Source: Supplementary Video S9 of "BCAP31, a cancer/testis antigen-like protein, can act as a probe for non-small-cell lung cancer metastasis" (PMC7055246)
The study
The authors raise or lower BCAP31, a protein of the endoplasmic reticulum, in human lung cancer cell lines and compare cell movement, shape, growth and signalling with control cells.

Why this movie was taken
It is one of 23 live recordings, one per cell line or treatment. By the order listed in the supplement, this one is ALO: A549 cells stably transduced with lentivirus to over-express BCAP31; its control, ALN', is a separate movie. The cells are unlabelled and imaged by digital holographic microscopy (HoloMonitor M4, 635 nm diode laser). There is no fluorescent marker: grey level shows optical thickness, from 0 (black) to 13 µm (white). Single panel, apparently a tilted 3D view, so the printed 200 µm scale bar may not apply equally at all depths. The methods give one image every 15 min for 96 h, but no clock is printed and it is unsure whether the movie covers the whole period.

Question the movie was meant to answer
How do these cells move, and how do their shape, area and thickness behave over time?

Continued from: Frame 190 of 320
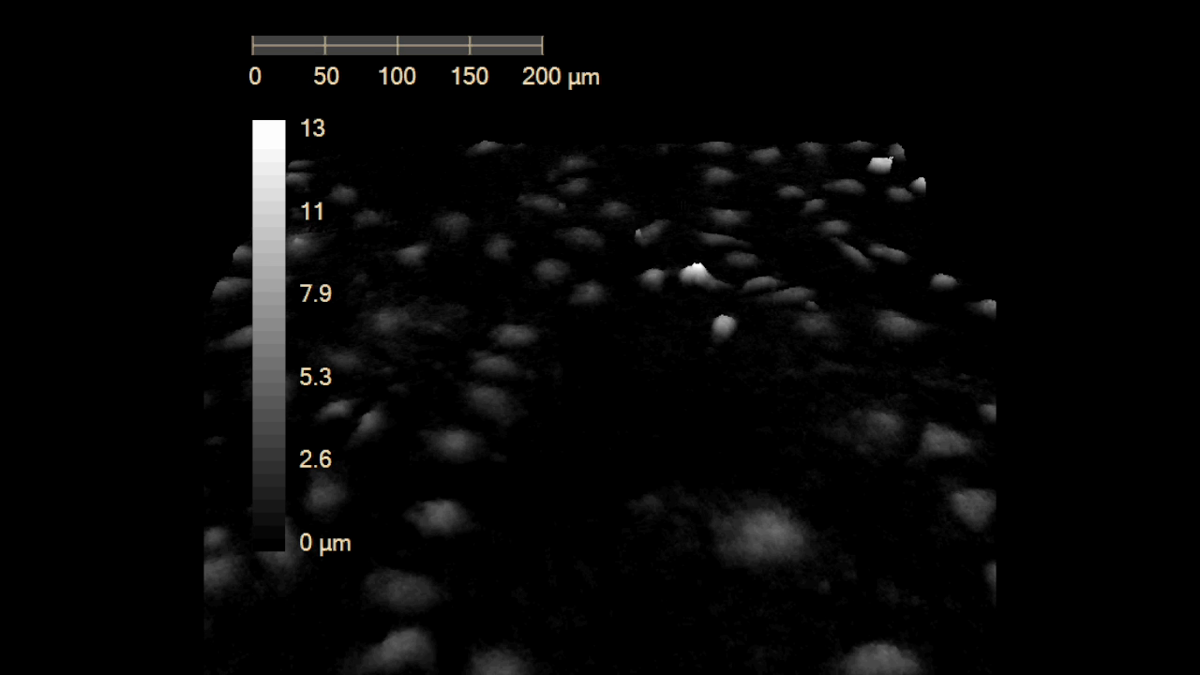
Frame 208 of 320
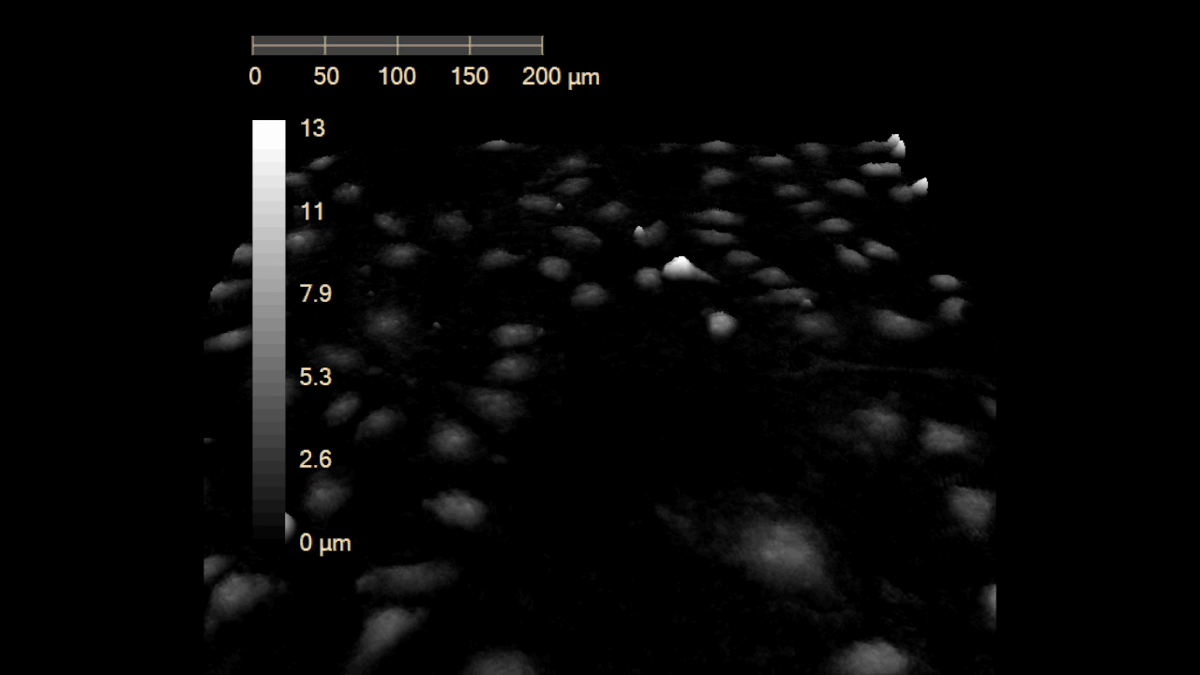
Proliferation continues, and the recently divided cells keep respreading. In the far right corner, the very tall cell briefly looks two-lobed, then becomes a lower, wider body, consistent with cleavage into adjoining daughters, although perspective hides the furrow. A cell beside it becomes very tall partway through and stays so, probably entering mitosis too. In the left group, one of the new daughters widens from a narrow spindle into a low oval, as expected when adhesions and protrusions rebuild.

Below them, a crawling cell advances, draws out a tapered rear and then shortens it, the same pull-and-release cycle on a smaller scale. A flat cell nearby stretches into a low bar without dividing.

The broad central cell's body moves forward while its low sheet fills out again back to the same tip, which is still anchored. A faint thread also returns at the right, further weakening my idea that the process broke. The persistently tall cell shifts away from its front neighbour, toward one of the daughters born behind it, leaving a tapered rear.

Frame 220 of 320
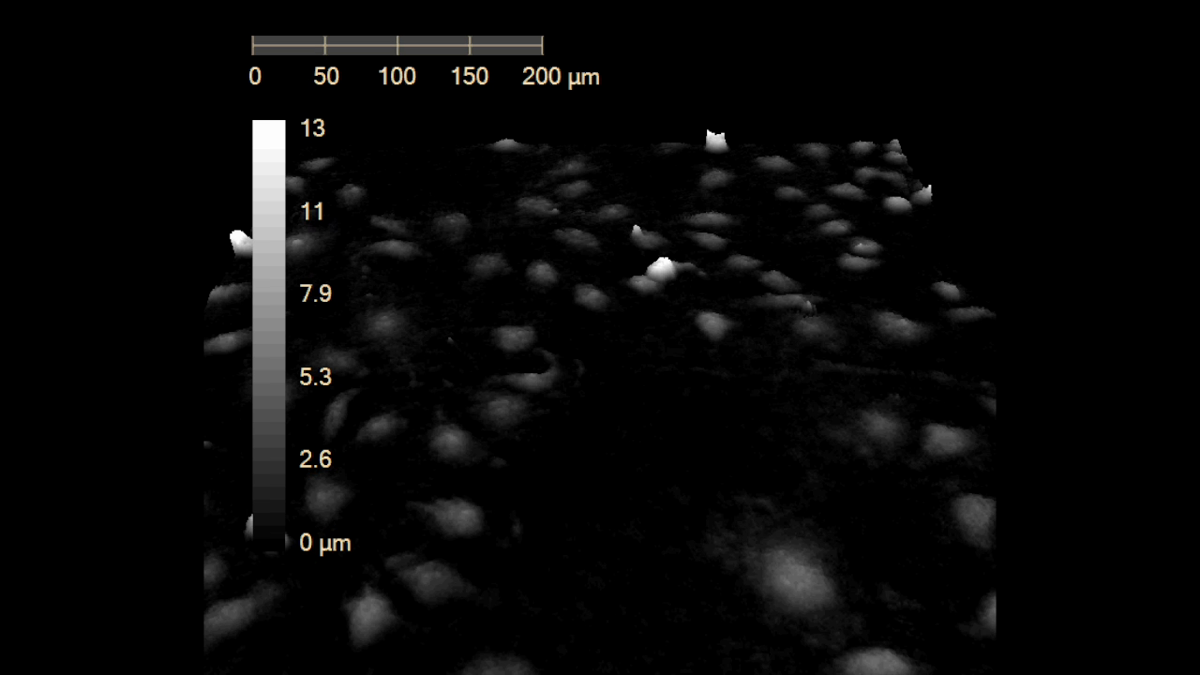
Crawling dominates, while more cells round up. At the left edge a cell becomes very tall partway through, and another at the far edge does so by the end; both are probably entering mitosis, though neither has cleaved. The tall cells in the far right corner lose height, consistent with leaving mitosis. A compact body beside one thickens, but it could be a daughter or the low neighbour already there.

The broad central cell advances, its rear sheet shortens and the old tip disappears in the last step, a second rear release after a long stretch. In the left group, one oval cell hollows on one side and becomes a crescent with a thin, curved rim, probably a lamella extending around bare substrate; a cell farther left narrows into a curved spindle. The persistently tall cell moves against the daughter it was approaching, apparently overlapping it, while its rear thins to a tail. At the right, a compact cell flattens into a low spindle, so spreading and contraction remain reversible across the population.

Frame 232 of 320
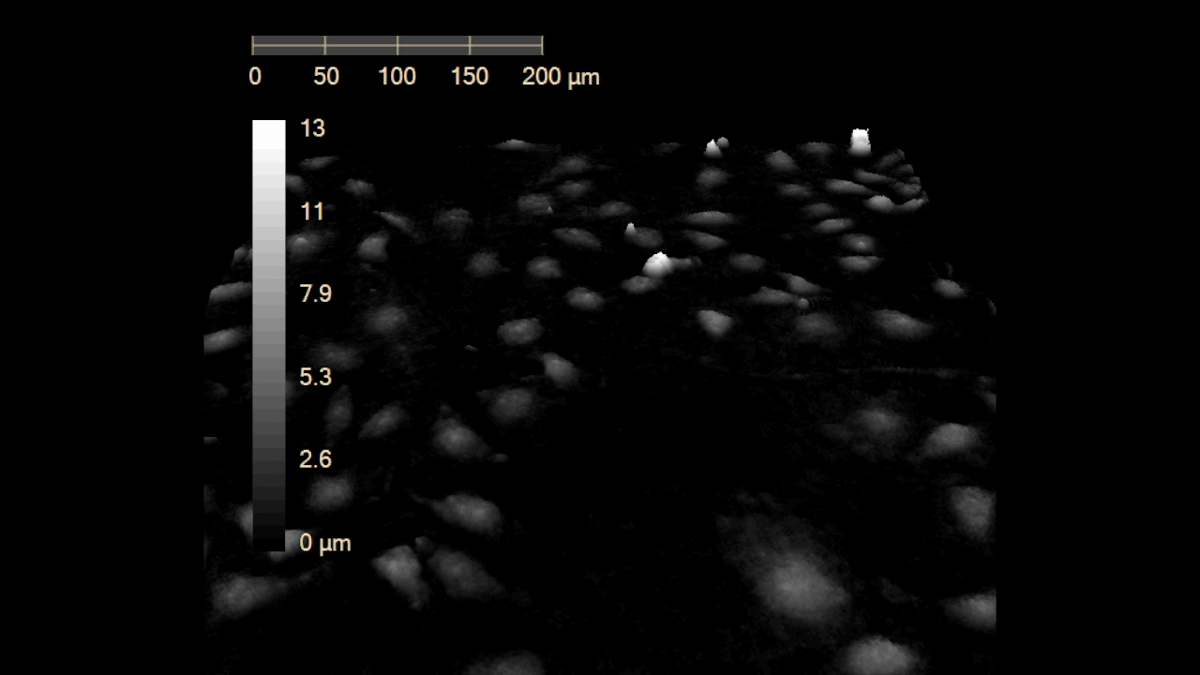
Division continues at the far edge, where the very tall cell gives way to two adjoining bodies, one smaller and both lower than their precursor. This supports mitotic rounding followed by cleavage, although perspective may exaggerate their inequality. Another cell there becomes very tall by the end, probably entering mitosis. The tall left-edge cell abruptly loses height without visible cleavage, so division remains unproven.

Elsewhere, crawling cells change shape quickly. In the left group, the crescent cell's body moves into the space its curved rim enclosed, and the rim disappears; this fits a lamella leading the body. A compact cell near the front spreads into a dome with a convex margin, closes in on its neighbour, then narrows with a tapered rear, consistent with protrusion followed by contraction.

The large, flat cell beside the open substrate lengthens its low sheet while its body barely shifts, so either new protrusion or lagging rear adhesion could be responsible. The persistently tall cell again shows no cleavage.

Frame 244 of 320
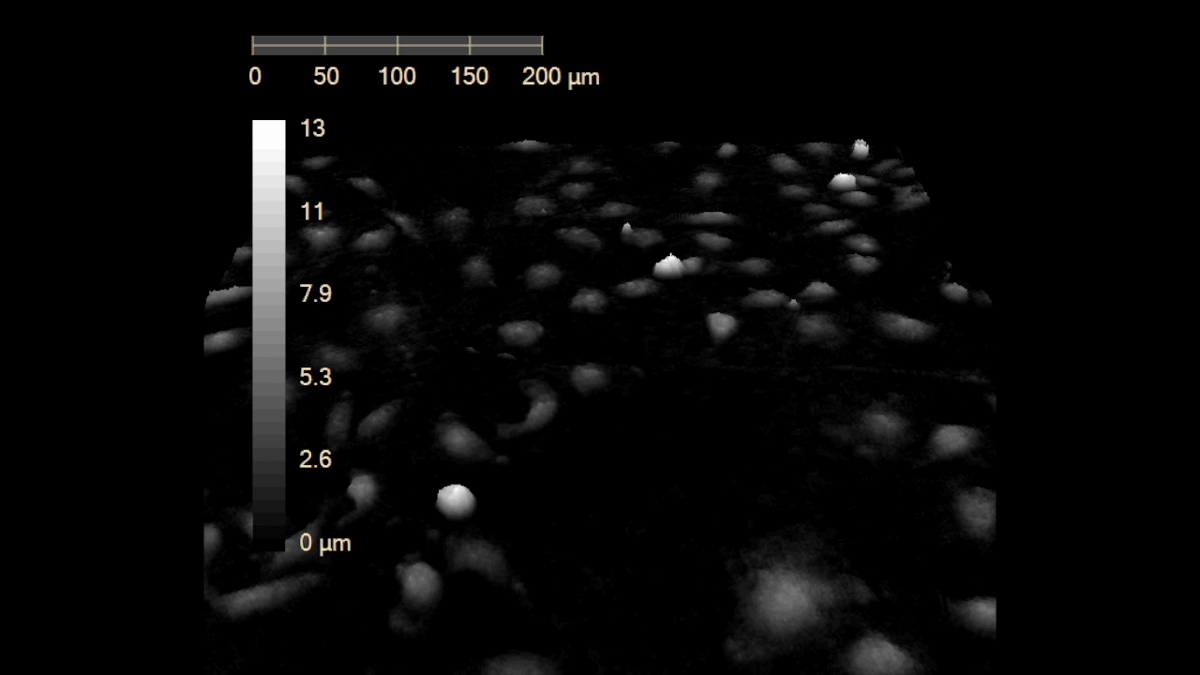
Another cell rounds up, almost certainly for mitosis, while its neighbours crawl. The oval cell in the near-left group first stretches into a curved spindle, then in one visible step becomes a tall, smooth sphere. Such rounding usually combines loss of adhesion, cortical tension and rising internal pressure; it has not cleaved, so detachment is not excluded. In the far right corner, a second cell becomes tall by the end, while the very tall one behind it loses height without a resolvable furrow.

Beside the sphere, a cell extends a thin, curved rim, then its body follows and draws out a tail, again fitting a lamella that leads. Deeper in, another advances while trailing a fine thread that gives way to small fragments, probably pieces of a retracting tail. A cell following close to its rear, nearer the front of the field, bends into a crescent.

The large, flat cell loses its long, one-sided sheet and spreads low margins in several directions, so its polarity has weakened. The persistently tall cell shifts slightly, without cleaving.

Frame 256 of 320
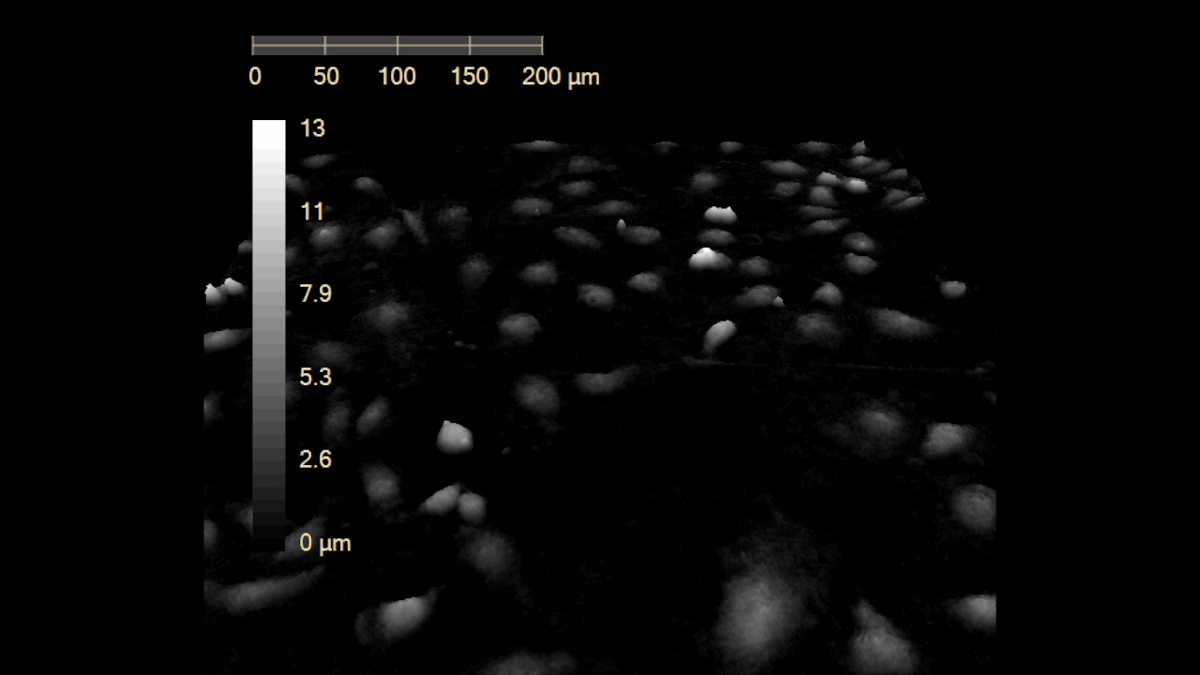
Three cells complete division here. The tall sphere in the near-left group cleaves into two equal, rounded daughters, so it was mitotic, not detaching; by the end both are lower and one is elongating, as adhesion and spreading resume. A left-edge cell rounds up and becomes two adjoining bodies, and the far-right tall cell gives way to two lower, separate bodies. Just behind the first daughters, a cell abruptly becomes tall and compact, leaving a small fragment where its tapered end lay. It is probably entering mitosis, as is a low, elongated cell deeper in that rounds up; neither has cleaved.

The crescent cell's body shifts into one arm while the other thins to a curved tail, then vanishes late as the body becomes oval. The arm was therefore a rear, probably held by adhesions until tension released it. The large, flat cell narrows and its low sheet becomes one-sided again, so its loss of polarity was brief. The persistently tall cell moves back, away from the daughter it had overlapped, toward a low lobe on its other side, which may be its own margin or an underlying cell. It has therefore reversed direction without visible cleavage.

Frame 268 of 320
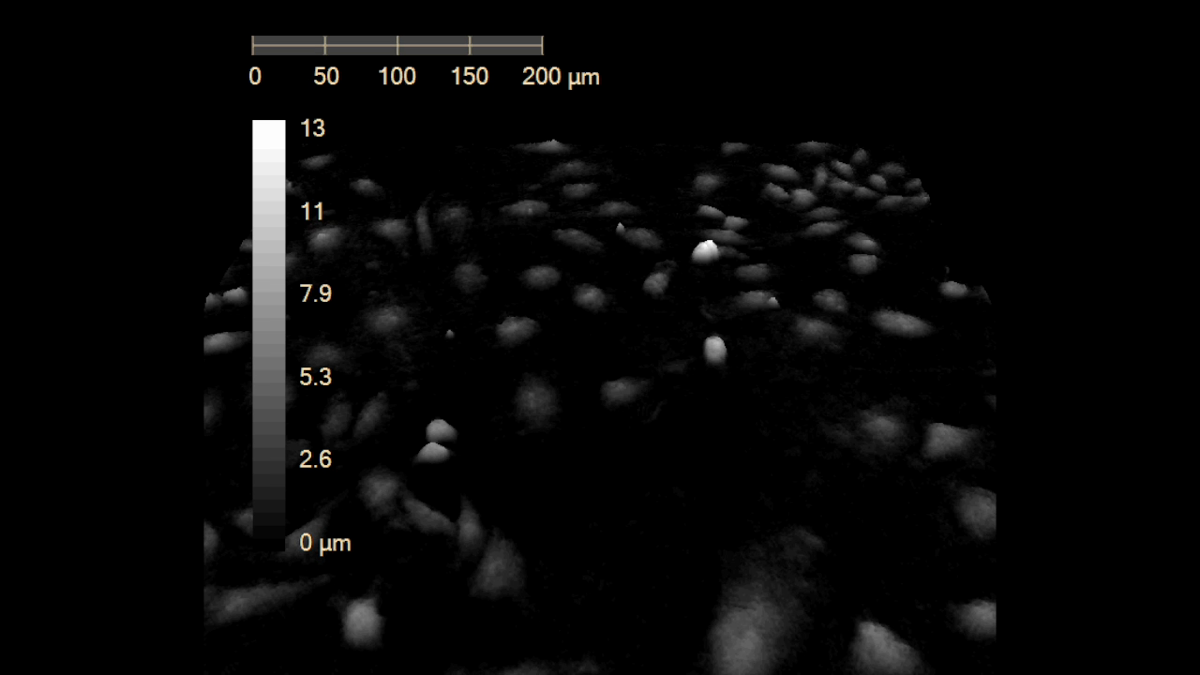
Two more cells finish dividing while the previous daughters return to a migratory shape. The compact cell in the near-left group cleaves into equal, touching bodies that then become lower, so its rounding was mitotic. The sisters born beside it flatten first into ovals, then into thin, tapered spindles that meet nearby cells, as adhesions and polarity return. Deeper in, a tall cell just behind the persistently tall one splits into two lobes and then two lower daughters; the persistently tall cell itself stays compact and uncleaved.

Closer to the open substrate, a slanted, elongated cell becomes upright and compact, by retraction or early mitotic rounding. Its low base is not all pulled in: a thin strip stays on the substrate between it and a crawling neighbour, probably shed as tension overcame its hold on the rest of the cell. Near the front, a thick cell's body moves into the space its curved rim covered, again fitting a leading lamella. The large, flat cell's body shifts away from its low sheet, which lengthens; this favours lagging rear adhesion, although the sheet's sideways spread could include new protrusion.

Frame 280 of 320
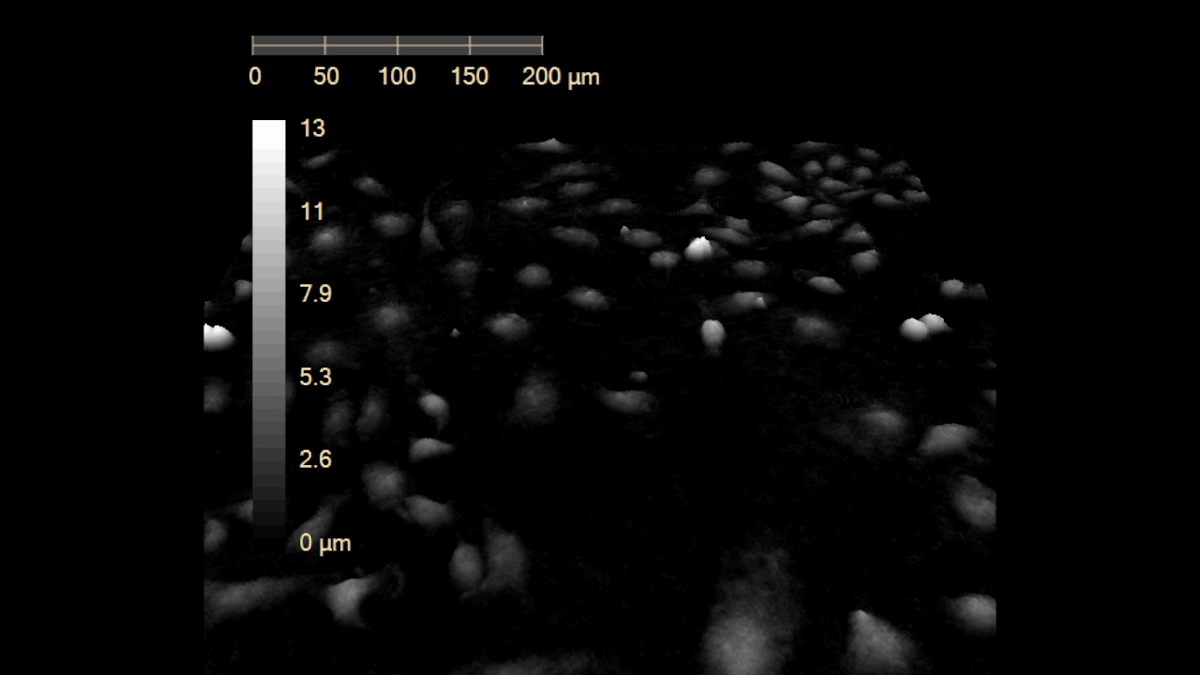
Division continues while the latest sisters resume spreading. A low, elongated cell on the right abruptly becomes a tall sphere, then cleaves into two touching, still-rounded daughters: a complete sequence from mitotic rounding to cleavage, within about 30 min at 15 min per image. At the left edge another cell becomes very tall by the end, probably entering mitosis.

In the near-left group, the new sisters draw apart at unequal rates. The nearer one flattens first, while the farther stays thicker and is briefly joined to it by a narrow neck, perhaps an intercellular bridge or simply a retracting tail; by the end they are separate, the farther one with a curved tail. The older spindle-shaped daughters shorten into ovals, so their polarity is reversible.

The upright cell by the open substrate shifts and tapers without cleaving, which favours retraction over mitosis. The thin strip left near it draws up into a small, compact body beside the crawling neighbour, as a membrane-bound fragment with its own contractile cortex probably would. Near the front, the thick cell spreads into a concave shape and sends out a thin, curved rim, probably a new lamella. The large, flat cell keeps its low sheet, and the persistently tall cell remains uncleaved.

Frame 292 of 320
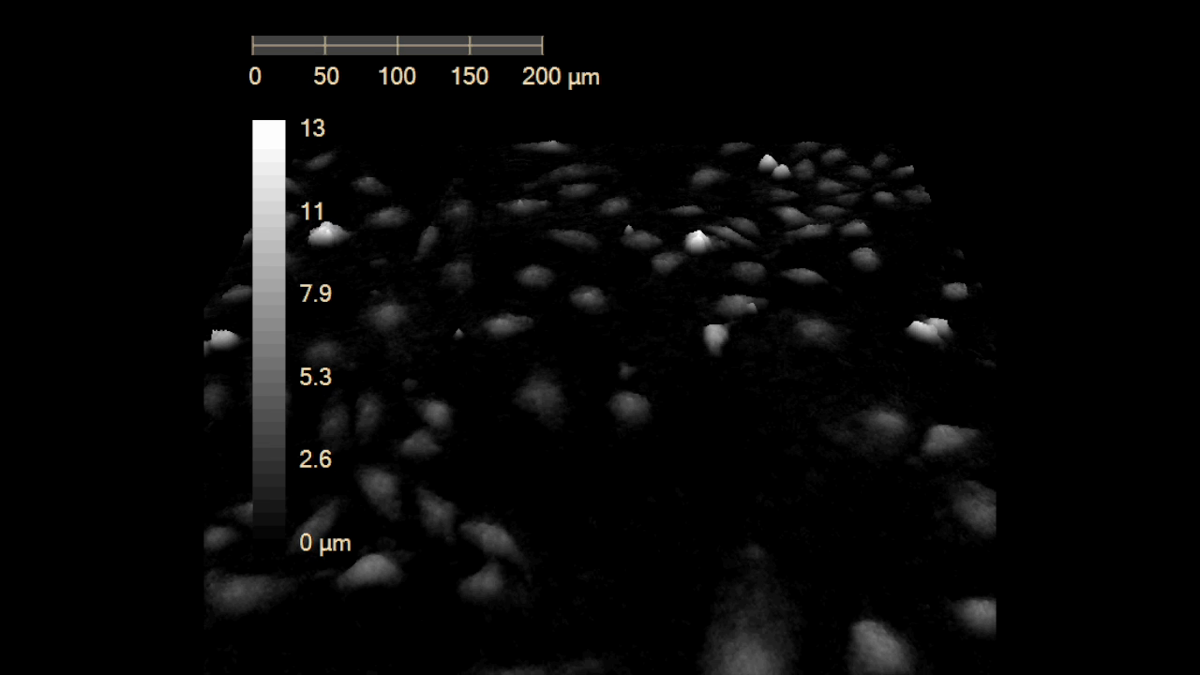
Division and crawling continue together. In the crowded far right group, a cell abruptly rounds up and then cleaves into two touching, still-tall bodies, a complete mitotic sequence. A low cell deep on the left becomes tall only at the end, probably entering mitosis. The tall left-edge cell loses height, and a lower body appears beside it, perhaps a daughter partly outside the field. The right-hand sisters remain thick and touching, so they have hardly begun to respread.

Near the front, the concave cell's body fills the space its curved rim enclosed and becomes a smooth mound, supporting the rim as a leading lamella. Its neighbour, an oval cell, contracts into a small, thick body, then flattens without cleaving. The farther of the recent near-left sisters pulls in its curved tail, while two cells in front of them lengthen into spindles. The large, flat cell's sheet narrows to a tapered tip as its body nears the field edge, further favouring a lagging rear.

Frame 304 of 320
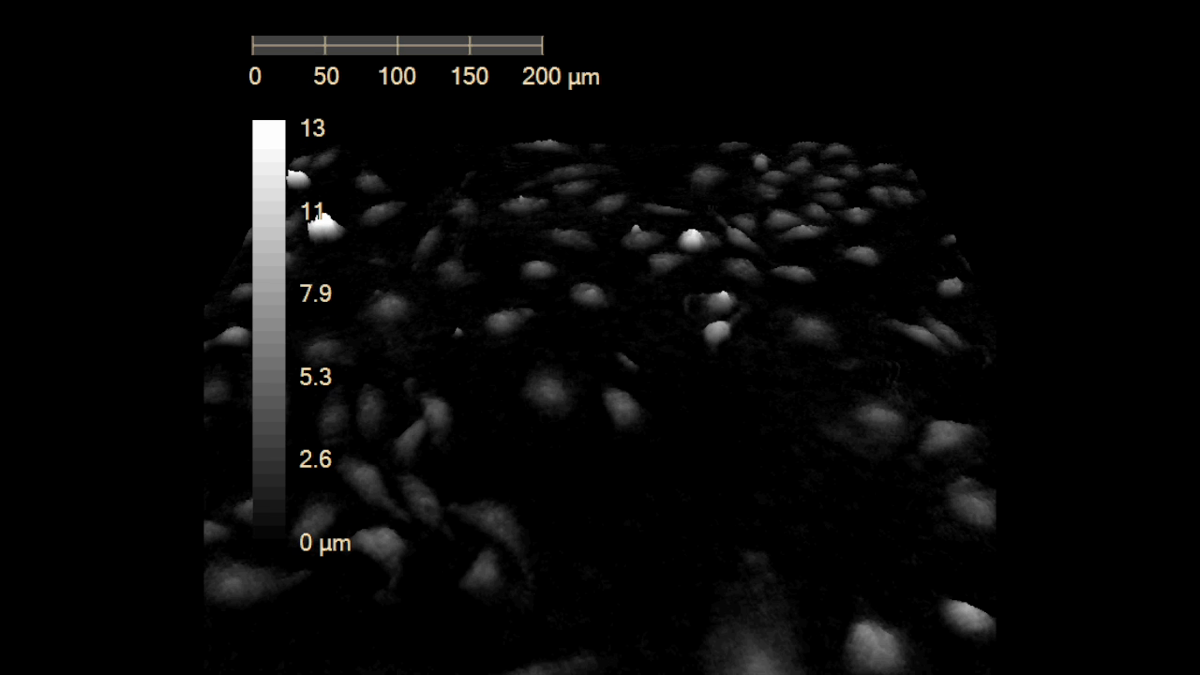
The latest daughters leave mitosis and regain crawling shape, while other cells round up. The touching sisters on the right lower and lengthen early, and by the end are two thin spindles lying almost parallel, so adhesion and polarity return quickly once respreading starts. The far-right sisters also lose height, one faster than the other. Deep on the left, the tall cell grows taller without cleaving, and another beyond it becomes tall at the end; both are probably in or entering mitosis.

Behind the upright cell, a low cell puts out a thin, curved rim around bare substrate, probably a lamella; its body then shifts toward the rim and thickens late, by contraction or early rounding.

In the near-left group, several cells lengthen into spindles, and the nearer recent sister stretches until its tip meets the farther one. The smooth mound shortens and thickens, then sends out a thin process, either new protrusion or a retained attachment. The large, flat cell's tip stays fixed as its body leaves view, as expected for an anchored rear.

